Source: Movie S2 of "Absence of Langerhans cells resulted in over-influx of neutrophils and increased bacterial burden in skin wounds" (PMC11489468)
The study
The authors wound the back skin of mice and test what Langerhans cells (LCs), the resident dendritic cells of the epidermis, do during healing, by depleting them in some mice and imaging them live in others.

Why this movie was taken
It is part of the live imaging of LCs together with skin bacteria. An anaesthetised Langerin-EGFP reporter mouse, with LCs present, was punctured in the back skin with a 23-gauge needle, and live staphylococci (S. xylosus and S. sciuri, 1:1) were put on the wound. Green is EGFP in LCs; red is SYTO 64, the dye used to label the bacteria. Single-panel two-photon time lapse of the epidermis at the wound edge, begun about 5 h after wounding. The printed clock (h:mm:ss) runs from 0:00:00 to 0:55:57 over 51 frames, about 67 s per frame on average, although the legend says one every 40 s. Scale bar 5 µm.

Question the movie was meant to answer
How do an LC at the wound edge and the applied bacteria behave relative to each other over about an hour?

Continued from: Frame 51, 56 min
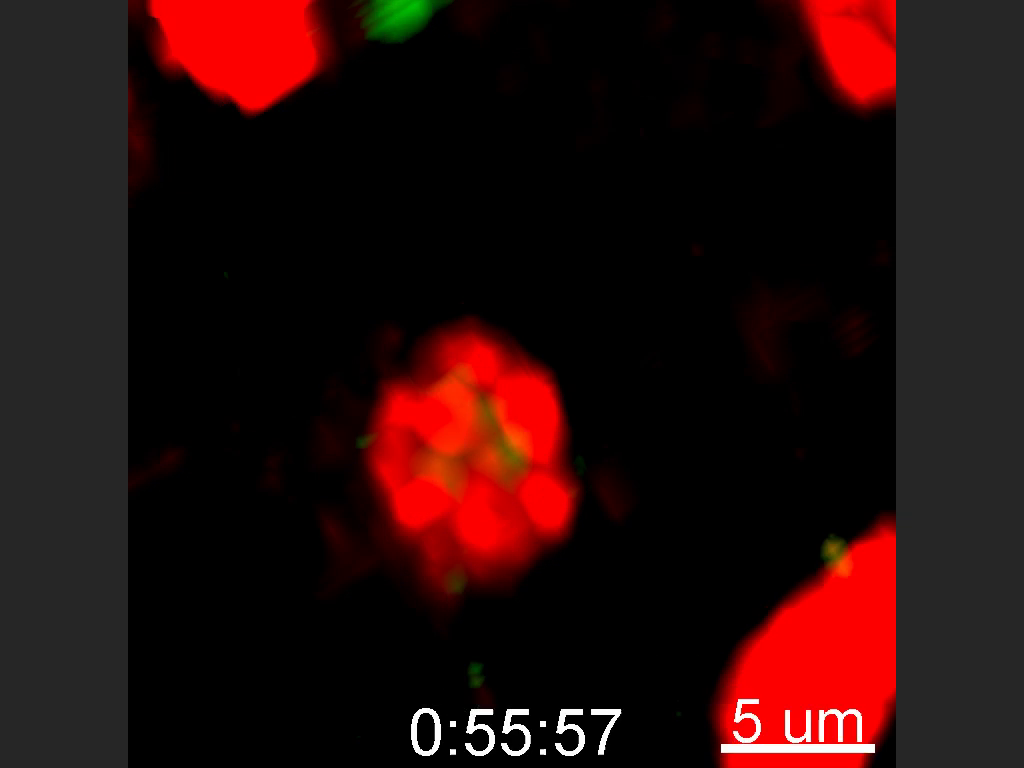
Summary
The Langerhans cell behaves as a resident epidermal sentinel: its body stays anchored, within about 1 µm of the same distance from a stained neighbour once that is visible, while its dendrites remodel. From 0 to 7 min, the slender dendrite sends a 2 µm spike to the edge of stained material, withdraws it, forks, loses an arm and forks again on a shaft of nearly constant length, probably through local actin turnover. The basal process bends and thins, and the flank lobe gains and loses fine connections. Weak SYTO 64 signal near the base suggests contact with stained material until about 18–19 min, but no cup closes around it.

SYTO 64 foci appear across the cell body from 11 min, number six or seven by 13–15 min, and brighten in fixed relative positions before nearly levelling off after 40 min. A neighbouring rounded mass with similar foci begins staining at about 14–19 min and saturates by roughly 36–40 min. The Langerhans cell's EGFP falls steadily from the first minutes, before any dye is seen inside, to about 5% of its displayed starting level. Its dendrites break, repeatedly rejoin until about 29 min, then disappear. Dye binding to host chromatin explains the fixed pattern best, although packed intracellular cocci remain possible. Photobleaching and depth changes probably explain much of the dendrite loss; retraction or membrane damage could add to it.

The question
The movie answers this partly. The Langerhans cell stays in place and probes with its dendrite tips; one tip touches or nearly touches the edge of SYTO 64-labelled material (0–7 min) but shows no sustained advance. That material does not visibly stream into the cell either. From 11 min, SYTO 64 signal increasingly overlaps the cell body, clearly at 20, 38 and 56 min. The authors' legend reads this as the cell taking up bacteria, which then accumulate in it. No frame shows a particle being captured, enclosed or carried inward, however, and the foci keep one arrangement from about 13 to 56 min in an oval of nuclear size, while a neighbour stains in the same way. Because related SYTO dyes label nucleic acid in both bacterial and host cells (PMC12919939), uptake is neither shown nor excluded. Bacterial behaviour itself remains uncertain: the large stained masses may be host nuclei, and the 1–2 µm particles bright in both channels (16–56 min) never approach the cell.

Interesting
1. SYTO 64 foci brighten in place, and a neighbouring mass follows a few minutes later (11–40 min). This could be dye reaching host nuclei, whose DNA-dense chromocenters in mice look like this (PMC9616805); I am fairly confident, but not certain. Test it with genetically fluorescent bacteria, an independent nuclear marker, and dye without bacteria, imaged in complete z-stacks.

2. The dendrite tip repeatedly extends and branches while its shaft keeps its length (0–20 min, with brief breaks). This could be the local extension and retraction cycling described for Langerhans cells in uninfected skin (PMC2583051). I am moderately confident of the remodelling, but not that bacteria cause it. Compare an actin reporter and tip turnover with and without bacteria, using rapid z-stacks and local actin inhibition.

3. EGFP fades from the start, well before SYTO 64 enters, so the dye cannot be its only cause. In the paper's other movie, without dye or added bacteria and at lower magnification, wound-edge Langerhans cells keep their dendrites for an hour, so the loss here may reflect heavier light exposure, the dye or the bacteria. A related dye, SYTO 13, kills cultured neurons within 3 h (PMC3599614). Confidence in any one cause is low. Test it with a membrane reporter, a spectrally separate viability dye, lower laser exposure and wounds without bacteria or dye.

